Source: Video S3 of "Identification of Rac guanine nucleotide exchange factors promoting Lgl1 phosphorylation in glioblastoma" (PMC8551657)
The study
The authors use CRISPR/Cas9 to knock out PREX1, a Rac guanine nucleotide exchange factor responsive to the PI 3-kinase pathway, in glioblastoma cells isolated from patients. They test what PREX1 does in phosphorylation of the polarity protein Lgl1, and in cell shape, movement and differentiation state.

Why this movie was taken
It is one of a set of videos comparing parental PriGO8A cells (Video S1) with PREX1-knockout clones made from them (Videos S2 to S4). This one shows clone 6, with mutations in both PREX1 copies. Cells grow as a monolayer on laminin-coated dishes at 37 °C. Single panel, phase contrast, 10× objective, no fluorescent marker; bright halos are an optical effect of phase contrast. The methods state one image every 10 min for 90 min, but the file has about 24 distinct images, so the true interval or duration is unsure. No clock or scale bar is visible in the frames supplied.

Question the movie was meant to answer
What shape do cells lacking PREX1 have, what kinds of protrusions do they make, and how do the protrusions and cell bodies behave over time?

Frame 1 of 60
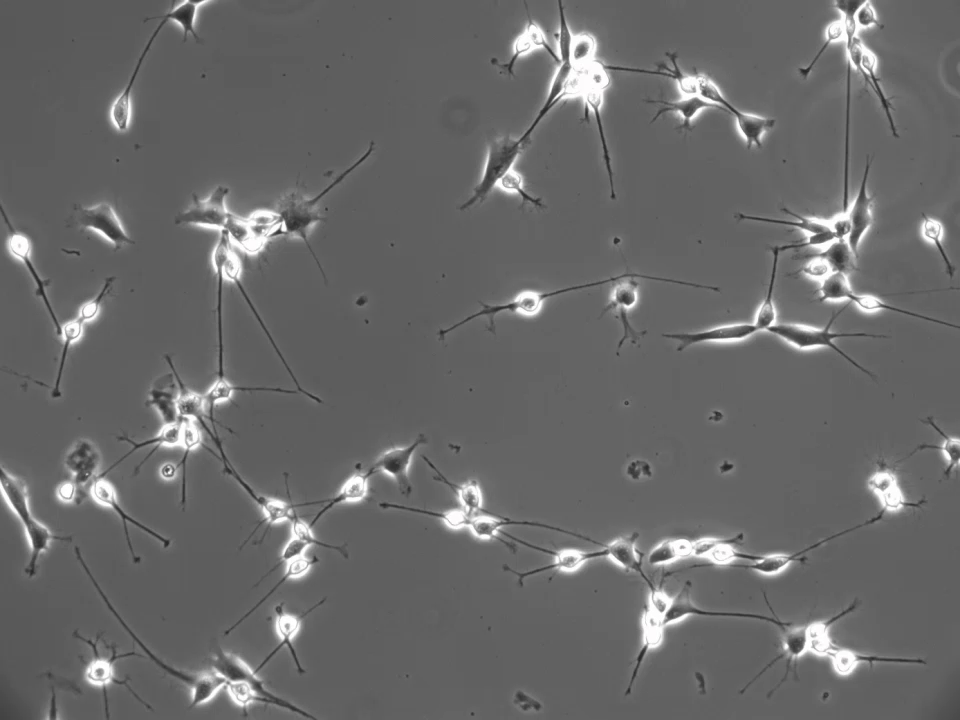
These are patient-derived glioblastoma cells on laminin, which integrins grip while actin pushes the membrane outward. In many cell types, PREX1 responds to PIP3, the PI 3-kinase product, and to Gβγ by loading Rac with GTP. Active Rac then drives branched actin through WAVE and Arp2/3, building broad lamellipodia, and Rac also feeds into the Par6–aPKC complex that phosphorylates Lgl1. Clone 6 lacks functional PREX1, so the movie asks which protrusions remain and how they behave.

At the start, most cells hold a compact, refractile and probably thick body, and reach out with one to several thin processes, many of them several cell bodies long. The processes are probably microtubule-supported, as in neurons and glia. Several fork or end in small, spread tips resembling growth cones, so local actin protrusion probably persists, perhaps through other Rac activators. Broad lamellae are scarce, though a minority of cells lie flatter and darker, so the clone is not uniform. Many bodies sit in small clusters or chains, with processes reaching neighbours; whether these are true junctions or simple contact cannot be told here. A few granular clumps are probably dead cells or debris.

This neuron- or glia-like shape fits reduced Rac-driven spreading, but attributing it to PREX1 loss needs the parental movie, and one frame cannot show whether processes are growing, retracting or stable.

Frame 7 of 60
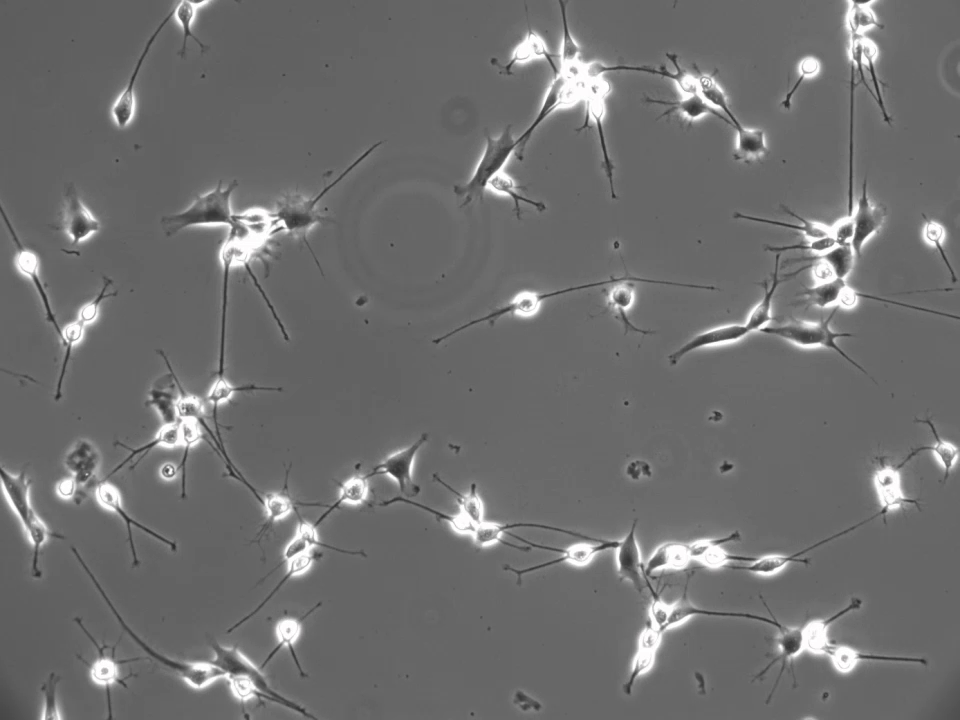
The processes of clone 6 are dynamic: over this interval they extend, retract and re-form at their tips while many cell bodies barely move. In the left-hand cluster, two long processes that met at their ends have both pulled back, one to well short of its former reach, so that contact was not a durable junction. Retraction like this probably combines loss of laminin adhesion at the tip with Rho-driven actomyosin contraction. In the three-cell group, one cell's forked end has become a single knobbed tip, while its neighbour has shortened a side process.

Bodies can move too. At the upper right, a rounded cell has left its neighbours and shifted along its leading process, whose tip also advanced, resembling the nucleokinesis of migrating neurons. One chain cell has become an upright spindle, and the isolated flat cell has reshaped, so some local spreading persists without PREX1. Many other long processes stay in place, perhaps held by microtubules and adhesion.

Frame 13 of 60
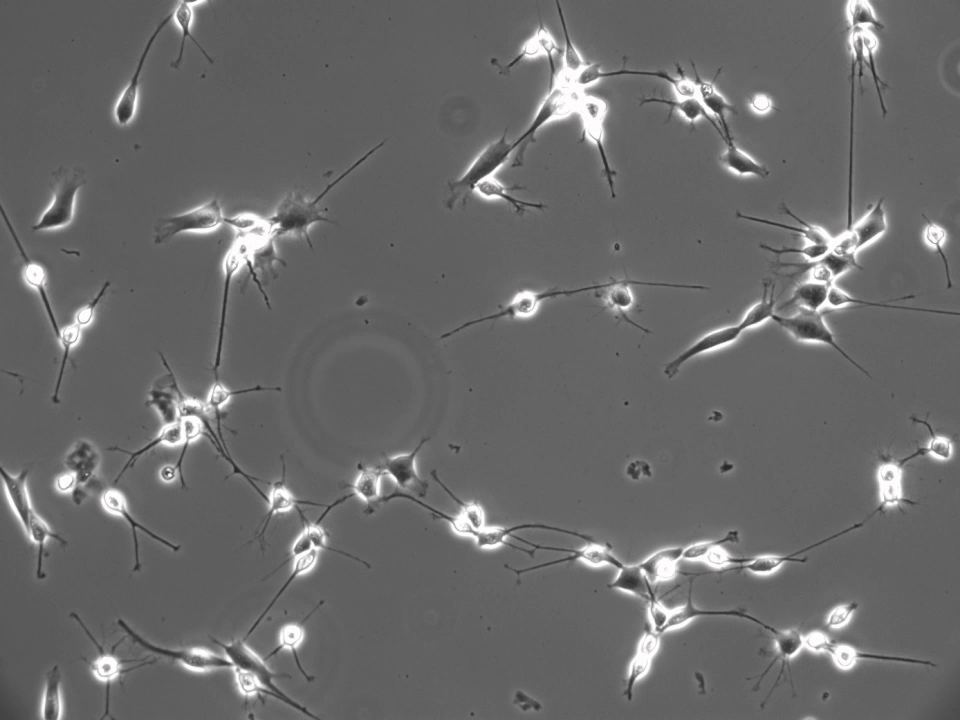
Several clone 6 cells now move by pulling the body into a process, so protrusion and translocation are coupled. The lone rounded cell at the upper right has travelled past its former process tip and kept almost no process, yet a very faint straight thread still runs from it toward the neighbours it left, probably a retraction fibre. This fits nucleokinesis-like movement, probably driven by actomyosin, followed by loss of the front attachment; simple retraction and rounding would look similar. In the lower-right cluster, a small body now sits along what was a forked-tip process, close to the tip, which held its place. It probably slid out from beside its neighbour: two stacked bodies could already be made out there at the start, so a division just now is unlikely.

Elsewhere, withdrawal is uncoupled: the long curved process at lower left has lost about half its length and thickened while its body stayed put. The isolated flat cell has polarised, with a broad, frilled front and tapered rear, so lamella-like spreading survives without PREX1, perhaps through other Rac activators. A rounded chain cell has closed up against its flat neighbour, while many long processes remain unchanged.

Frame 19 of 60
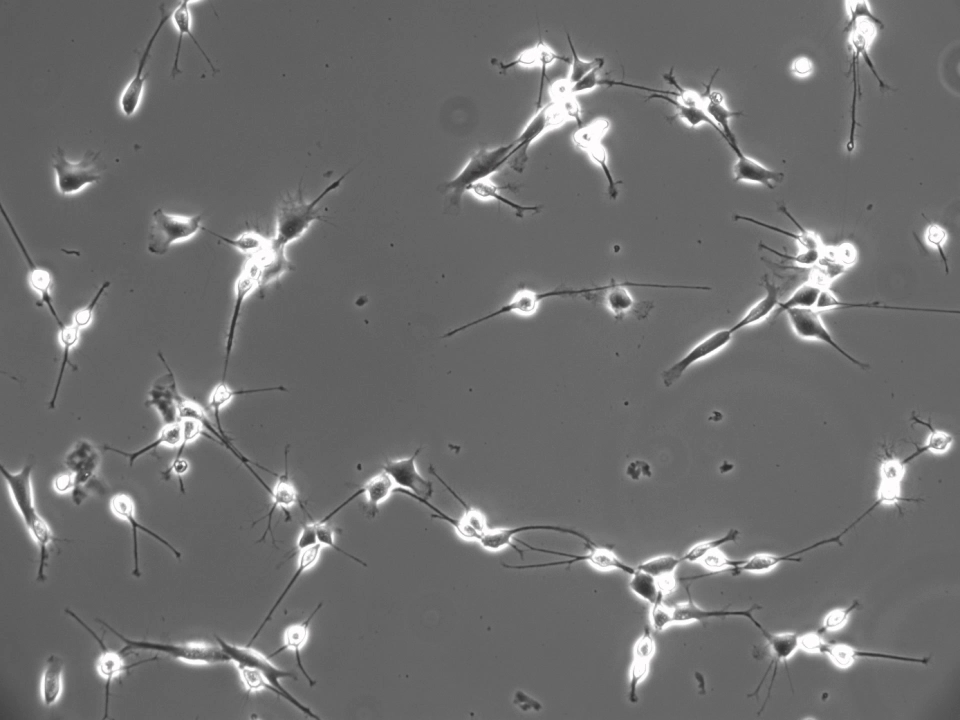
Clone 6 cells are now letting go of several long-range attachments, and some replace a thin process with a broader edge. The longest process, which spanned from the top-right cells to the cluster below, has withdrawn to a small terminal bulb, leaving a faint thread that is probably a retraction fibre still stuck at its old anchor. In that cluster, a flat cell has apparently lost its spread shape and rounded up, leaving fine threads around it, through de-adhesion or perhaps mitotic entry.

Spreading rises elsewhere. The leftmost cell of the left-hand cluster has fanned out and stays tethered by a thin strand, the isolated flat cell has drawn in its tail behind a spiky front, and a mid-field cell has swapped a process for a ruffled lamella. Residual Rac activity probably supports this.

In the upper cluster, a body has slid toward its anchored process tip, as in nucleokinesis. The lone round cell has reversed and come back along almost the same line, without a visible process at its front. A faint thread still points from it to its old neighbours, so recoil along a retained fibre is more likely than free drift, and its movement now is not clearly nucleokinesis.

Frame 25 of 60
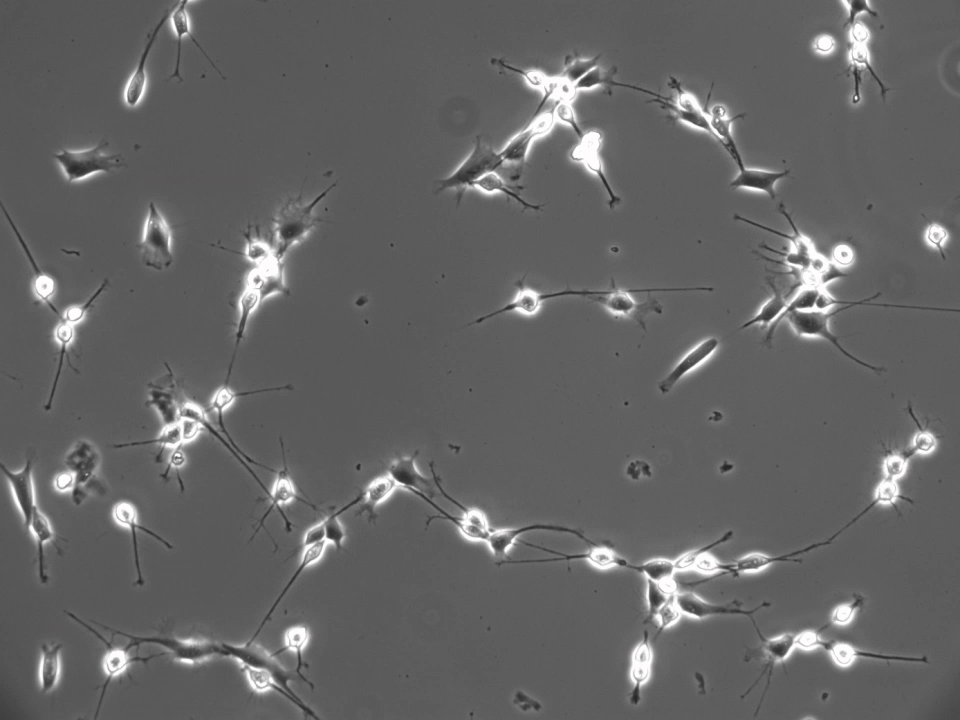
Clone 6 cells are breaking contacts and repolarising, so the network loosens at its edges while much of its core holds. Beside the right-hand cluster, two cells that were joined end to end have parted: one is a rod whose far tip has hardly moved, the other has drawn back toward the cluster, and a faint strand remains in the gap. Shortening from both sides suggests that actomyosin tension outlasted a weak cell–cell contact. The fan-shaped cell has also lost its tether to the left-hand cluster and turned its axis, with a frilled edge at one end and a point at the other, so these cells can still choose a new front.

The top-right process has withdrawn further toward its body. Bodies crowded in the upper cluster have spread out along shared processes, and some look flatter and less refractile; sliding on neighbours as a track, respreading, or both would fit. A cell in the right-hand cluster stays round without dividing, which leaves mitotic entry possible but unsupported. The lone round cell has moved back nearly to the neighbours it left, still without a visible process, so its excursion was out and back. That fits a pull on a retained thread, or re-adhesion, better than drift.

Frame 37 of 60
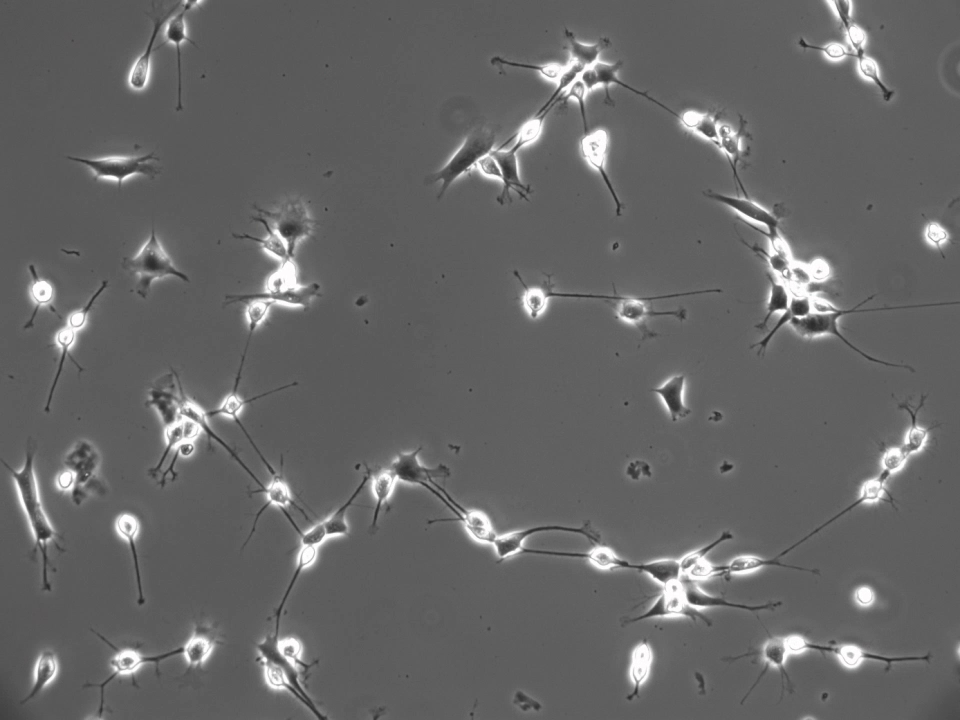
Clone 6 cells can still migrate by pushing out a small spread edge and then pulling in the rear. The rod that separated from the right-hand cluster splayed its far end first, then shortened into a compact three-pointed cell farther from the cluster. This probably pairs residual Rac-driven actin at the front with myosin contraction and release behind.

A lower-left cell shows a steadier, neuron-like mode. It began with a forked leading process; one branch has now been withdrawn completely while the other has grown forward, and the round body has followed by nearly two body widths since the start. Choosing one branch probably sets its direction.

Contacts both break and form. At lower left, a stretched cell has parted from its neighbour and contracted into a short, spiky-edged body. On the right, a flat cell has elongated and slid down to bridge the upper chain and the cluster, so the network is rearranging. In the upper cluster, stacked refractile bodies have opened into flatter, many-pointed cells. The round cell at the upper right has rejoined its neighbours and regrown a knobbed process that points away from them, so its rounding was reversible. Conversely, the lower-right cell that had slid out along its process has lost that process and rounded up. The fan-shaped cell now has several points and no clear front, suggesting polarity is short-lived.

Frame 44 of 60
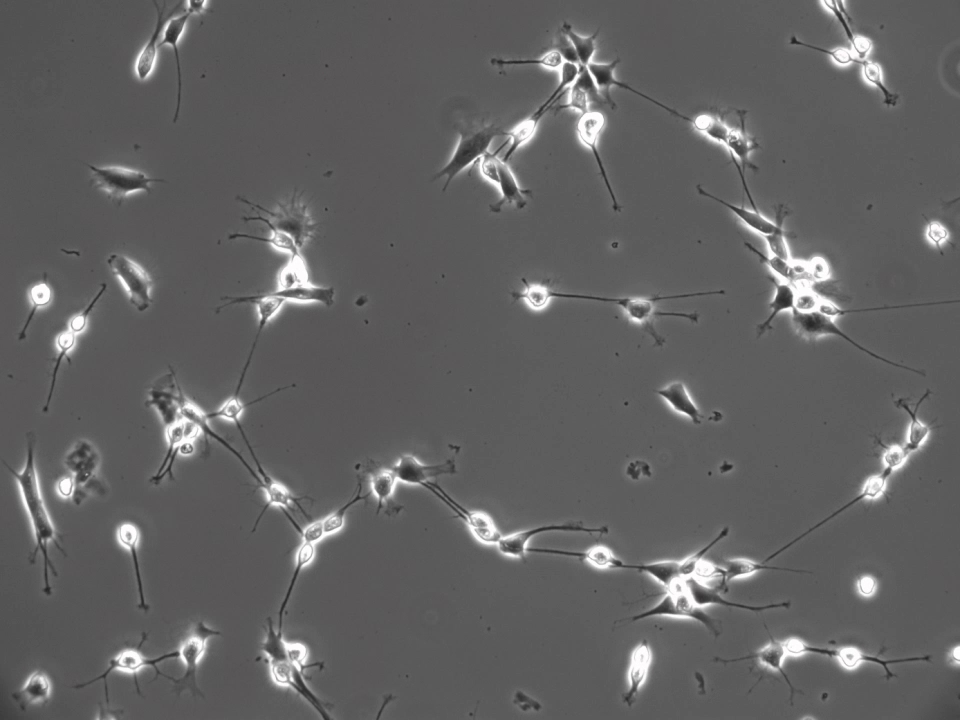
Clone 6 cells are re-choosing their axis faster than they travel, while long anchored processes hold their place. The three-pointed cell below and to the left of the right-hand cluster has stretched along a new axis, and its body has shifted slightly toward the narrower, finely tipped end, so that end leads and the blunt end trails. The multi-pointed former fan-shaped cell has drawn in its points and become a blunt rod, supporting short-lived polarity. This probably reflects brief, competing patches of actin assembly and myosin contraction.

Below the upper cluster, a refractile body has slid back toward its neighbours while its distal process tip stayed put, so the process between lengthened. Body sliding can therefore run away from an anchored tip, probably pulled by actomyosin or microtubule motors. The lower-left cell that kept a single leading process moves the other way, its body and tip advancing together.

At lower left, a rounded cell has flattened into a two-ended shape with splayed tips, while a nearby teardrop cell has withdrawn its process and become compact. Spreading without PREX1 thus persists, but differs between neighbours. The rounded cell in the right-hand cluster still has not divided.

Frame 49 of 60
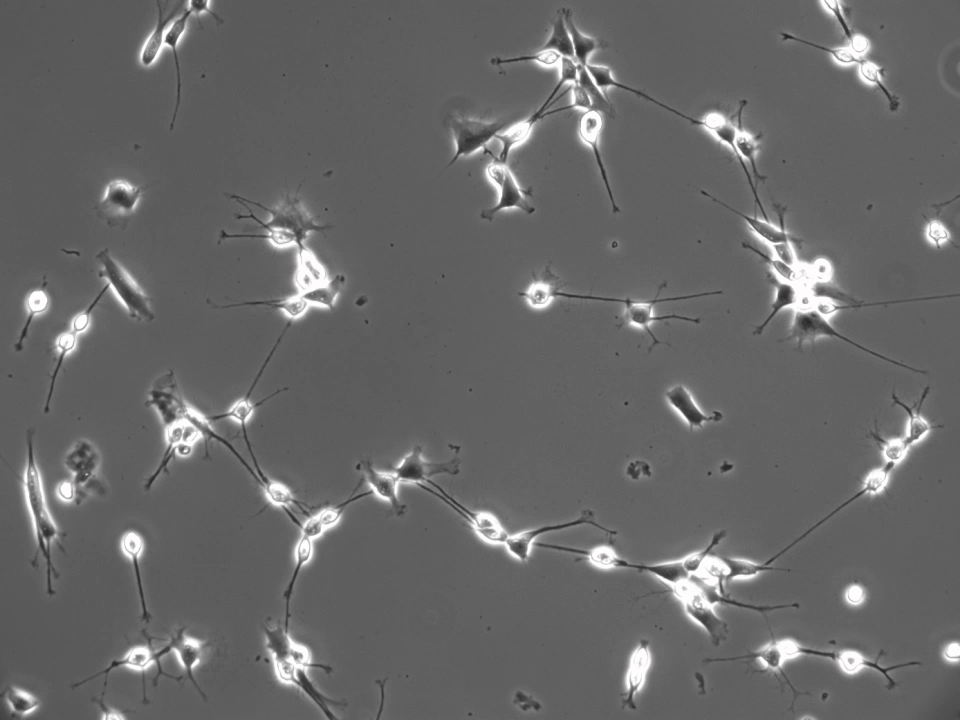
Clone 6 cells keep swapping between spread and contracted shapes, so losing PREX1 has not fixed them in one form. An isolated flat, spindle-shaped cell at the upper left has drawn in both ends and rounded up, with fine threads left around it, probably retraction fibres. De-adhesion with actomyosin contraction could explain this, as could mitotic entry, but no division is visible. Just below, the blunt rod has stretched into a flatter, narrower spindle whose flank now meets a neighbour's process tip.

Processes are retracting and branching in parallel. In the packed cluster toward the right end of the chain, a cell has lost its leftward process as its body moved the other way, consistent with rear release. The formerly three-pointed cell has kept its axis and moved a little further the same way, its leading end filling out until it touches a piece of debris, so this polarity has outlasted the earlier ones. Meanwhile, a long chain process has grown a forked, growth-cone-like tip, and a mid-field cell has put out a new side branch, suggesting that local actin assembly persists, probably through other Rac activators or Cdc42. Many long anchored processes still hold.

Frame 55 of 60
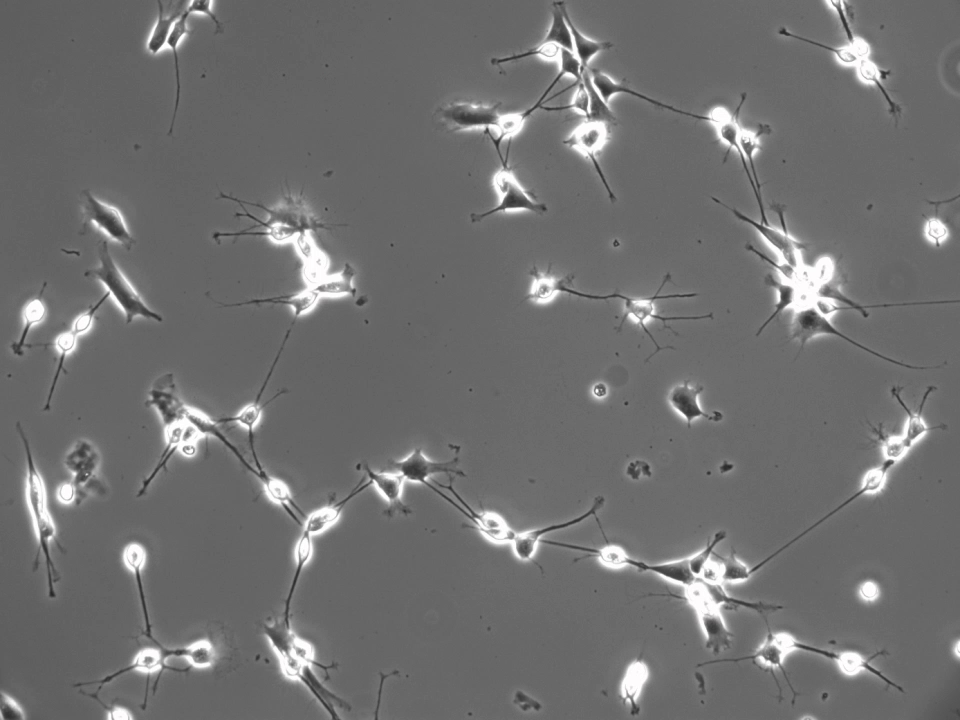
Clone 6 cells can reverse rounding, so contraction here is often a passing state rather than a loss of spreading ability. The isolated cell that rounded up at the upper left has flattened again into a single tapered spindle. That makes my mitotic-entry alternative unlikely and favours temporary de-adhesion, with the retraction fibres perhaps guiding re-spreading. In the right-hand cluster, the long-round cell has now lengthened into an oval with no visible cleavage furrow; early division and the start of respreading both fit. Conversely, at lower left, the cell with splayed tips has rounded up inside a fringe of fine threads, while keeping a thick link to its neighbour. The single leading process of the steadily migrating cell has just reached that neighbour, with its round body still following behind.

At the left of the upper cluster, a flat cell has reshaped from a pointed fan into an elongated, frilled lamella, so broad actin protrusion persists without PREX1, perhaps through other Rac activators. Nearby, a teardrop-shaped body has shortened its process and put out spiky edges. The cell lying against debris has also contracted into a compact, spiky body, losing its axis.

In the mid-field pair, the straight process joining the two cells now curves, suggesting lower tension along it. The chain process's forked tip has collapsed to a knob with a trailing thread, so that branch was short-lived.

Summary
In many cells, PREX1 activates Rac downstream of PI 3-kinase, driving branched actin and broad lamellipodia. Clone 6 lacks functional PREX1, yet its cells keep extending, anchoring, contracting and respreading. The file holds ten pictures, each shown for six frames, which fits the stated 10 min interval over 90 min; times below assume it.

At frame 1 (0 min), most cells have compact bodies and long thin processes, many contacting neighbours; a minority are flat. By frame 13 (20 min), several processes have shortened while others hold, and an isolated flat cell has polarised with a frilled front. By frame 25 (40 min), the longest process has withdrawn and two end-to-end cells beside the right-hand cluster have parted. The freed rod shortens and moves away by frame 37 (60 min), turns onto a new axis by frame 44 (70 min), keeps it at frame 49 (80 min) and loses it by frame 55 (90 min). Over the same period, stacked refractile bodies in the upper cluster open into flatter, many-pointed cells. Between frames 49 and 55, an isolated cell rounds and respreads.

Throughout, much of the chain and several anchored processes persist. Local actin assembly, probably through other Rac activators or Cdc42, seems to compete with adhesion and actomyosin contraction. I saw no clear division.

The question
Cells lacking PREX1 mostly have small, refractile bodies with one to several long, thin processes, often forked or growth-cone-like at the tip (frames 1, 25 and 55). Broad, frilled lamellae are uncommon but real (frames 13 and 55). Tips extend, branch and collapse while many shafts stay anchored. Bodies hold position, slide along processes or move short distances, usually with brief polarity. One lower-left cell is steadier: it withdraws one branch of a forked leading process, and its body follows the other for about three body widths in 90 min.

The parental movie looks different: more cells are flat spindles or polygons with shorter, thicker extensions, and long thread-like processes are fewer, though present. Clones 4 and 18 share the long thin processes, which supports a link to PREX1 loss. This is a comparison by eye of one field each, and a PREX1 add-back is still needed to prove cause. In earlier work, knocking PREX1 down in these same PriGO8A cells reduced their motility (PMC5352422); I did not measure speed against the parental cells. The effect may depend on context, because PC12 cells lacking PREX1 lose neurite-like protrusions and spreading under sphingosine 1-phosphate (PMC8469755).

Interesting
Some bodies slide toward or away from a process tip that stays put (upper cluster, frames 19 and 44), and the lower-left cell moves body and tip together after losing a branch by frame 37. This could be nucleokinesis-like migration. I am confident of the movement, less so of the mechanism. Labelling nuclei and centrosomes, then inhibiting myosin II or dynein, would test it.

Threads left behind may pull cells back. The lone cell at the upper right moves out until frame 13, then returns along almost the same line by frame 25, and a very faint thread joins it toward its old neighbours at frame 13. Similarly, the link at the right end of the chain changes owner: the chain cell's process withdraws between frames 7 and 37 while a thin thread from its partner lengthens to replace it. The link is kinked where they meet at frames 19 and 25 and straight later. Both movements are clear, but tension is a guess. Laser-cutting a thread and measuring recoil would test it; N-cadherin staining would show whether true junctions transmit force.

Rounding has different outcomes: one isolated cell rounds and respreads within about 20 min, whereas a cell in the right-hand cluster stays round from frame 19 to frame 49, about 50 min, then becomes oval by frame 55. That cell could be in an ordinary mitosis, slowly losing adhesion, or about to respread; the movie ends too early to tell. I am moderately sure of its identity, because the cluster is crowded. Histone and active-RhoA reporters would separate these explanations.

